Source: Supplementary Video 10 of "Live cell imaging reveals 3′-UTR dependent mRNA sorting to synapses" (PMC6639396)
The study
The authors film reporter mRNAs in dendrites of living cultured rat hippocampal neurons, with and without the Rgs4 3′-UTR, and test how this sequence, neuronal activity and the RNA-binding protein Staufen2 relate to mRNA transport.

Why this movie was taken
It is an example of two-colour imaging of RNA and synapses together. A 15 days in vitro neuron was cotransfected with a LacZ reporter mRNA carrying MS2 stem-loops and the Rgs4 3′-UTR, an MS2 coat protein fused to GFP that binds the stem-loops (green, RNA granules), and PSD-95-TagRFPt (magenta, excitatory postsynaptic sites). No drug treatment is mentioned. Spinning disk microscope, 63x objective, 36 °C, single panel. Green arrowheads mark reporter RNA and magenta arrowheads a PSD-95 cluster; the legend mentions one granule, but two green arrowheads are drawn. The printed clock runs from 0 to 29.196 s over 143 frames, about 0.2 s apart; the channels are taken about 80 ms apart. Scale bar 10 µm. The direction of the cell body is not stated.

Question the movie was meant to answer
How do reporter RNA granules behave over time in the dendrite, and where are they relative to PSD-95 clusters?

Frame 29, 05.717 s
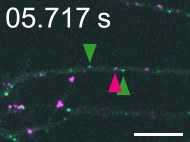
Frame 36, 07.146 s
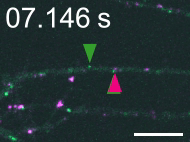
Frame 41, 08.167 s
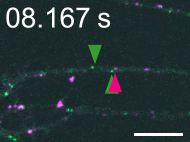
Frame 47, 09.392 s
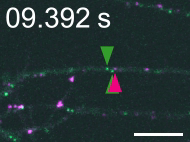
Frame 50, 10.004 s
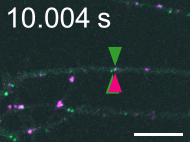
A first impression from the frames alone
Two long-paused RNA granules start about 2.5 s apart and converge from opposite directions on the same PSD-95 site. Frames: both granules rest for about 5 s, 4-5 µm to either side. The first starts at about 5.1 s and is beside the cluster by about 6.1 s. The second starts at about 7.6 s, passes the first, and settles at the cluster by about 11.2 s. Knowledge: bidirectional motor runs with pauses are normal for dendritic mRNA, so each run alone is ordinary. Inference: convergence on one submicrometre spot suggests a local stop signal, such as a calcium rise, actin or a change in the track, and possibly a start signal felt on both sides. Chance and selection of a striking example are the main alternatives.

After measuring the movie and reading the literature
Two RNA granules meet at one synaptic site
Once in two movies that could show it, two RNA granules resting 4-5 µm either side of a synaptic marker set off within 3 s of each other and ran inward to it; only the second stayed, and whether this is more than a coincidence of ordinary travel and docking is untested.

The claim that matters, that convergence on one synaptic site reflects a shared local signal, could not be tested: it needs paired arrivals compared with shuffled PSD-95 positions in many dendrites, and a calcium or actin readout. What is available is one pair in one movie; the only other movie with PSD-95 has none, so 1 of 2.

Seen. Two RNA granules rest 4.1 µm right and 5.3 µm left of a PSD-95 cluster. The right one starts at 5.1-5.3 s, runs at 4.4 µm/s and brakes 0.55 µm from the cluster at about 6.2 s. The left one starts at 7.6-8.0 s, runs at 2.5 µm/s, crosses the first at about 9.8 s, overshoots and settles by 11.1-11.5 s. Clusters are stable, and green rises at this cluster alone, so drift and bleed-through do not explain it.

'Converge on one spot' is too strong. The right granule creeps 1 µm past, wanders, and leaves leftward at 21 s; only the left one stays, 0.16-0.3 µm from the cluster. Half of all points on this shaft lie within 1 µm of a PSD-95 peak, so the right granule's rests are no closer than chance; the left granule's is. Which granule is which after the crossing is inferred from lane and speed.

Timing. Hand-read starts show no excess of close pairs in Movie 10 (1 against 2.6 expected, or 2 against 3.6 with one further event); Movie 9 leans the other way without being significant (4 against 2.6, p 0.23). Six or seven starts give little power.

Against my reading: a simple model gives this exact pair only 0.1-1%, so coincidence relies on many candidate pairs and on selection for display. The paper's docking rate suggests a second docking within 4 s in 1-6% of cases, but its events are steps in synaptic GFP, so one jittering granule may be counted repeatedly; the rate is probably too high.

The paper (PMC6639396) already reports docking, undocking and events concentrated at a minority of synapses. Time between arrivals and opposed arrivals are not in what I read. Organelles stalling at actin patches by shaft synapses (PMC6669925) and random run-and-rest switching (PMC10946522) offer ordinary mechanisms, untested here.

Conclusion: the event is real for this one pair. Independent runs plus ordinary docking is most likely (about 80%), a shared local signal about 10%. Cause and mechanism are untested.

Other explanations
1. One local signal (calcium, actin, track change) starts and/or stops both: about 10%. For: opposed runs, starts 2.5-2.8 s apart, both slow near the cluster, low modelled chance (0.1-1%). Against: A not held, two speeds, no excess of close starts. Untested: no calcium or actin label.
2. A fixed local obstacle or actin patch slows any cargo, with no timing signal: about 5% as the whole story, and compatible with the best explanation. Lysosomes stall at actin patches by shaft synapses (PMC6669925). Against: A creeps past rather than stopping. Untested.
3. B stopped by meeting A: about 3%. Against: B crosses A and overshoots the cluster.
4. Artefact (drift, bleed-through, splice, arrowheads): about 1%.
Separate from these: a swap of identity at the crossing, about 5%; it would exchange which granule docks but leave the convergence.

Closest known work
Nearest: PMC6639396 (source, opened). Same: docking, undocking and repeated events at single PSD-95 clusters. Left as new: only the description of one opposed pair arriving about 4 s apart, one staying and one leaving.
PMC6669925 (opened in part): lysosomes and kinesin-driven peroxisomes stall at actin patches near shaft synapses; different cargo.
PMC10946522 and PMC5783941 (opened in part): dendritic beta-actin and Arc RNA particles switch randomly between runs and long rests; single-particle statistics, no pair analysis in the passages read.
PMC8020670 and PMC5563073 (search abstracts only, not opened): mRNA dynamics with plasticity; RNA docking at axon branch sites.

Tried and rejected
The single-spot tracker merged the tracks at frame 47; two-spot fits replaced it. Stage movement, repeated frames and bleed-through checked and rejected. Onsets were read by eye; leaving out the lower-dendrite split at frame 41 was arbitrary, so the test was rerun with it: still no excess. The estimate of 5-24 chance pairs in the paper's 414 dockings was withdrawn, because it mixes two analyses. The uncaging movie was tried as a control for a local signal and found too slow. Six searches used, four other movies opened.

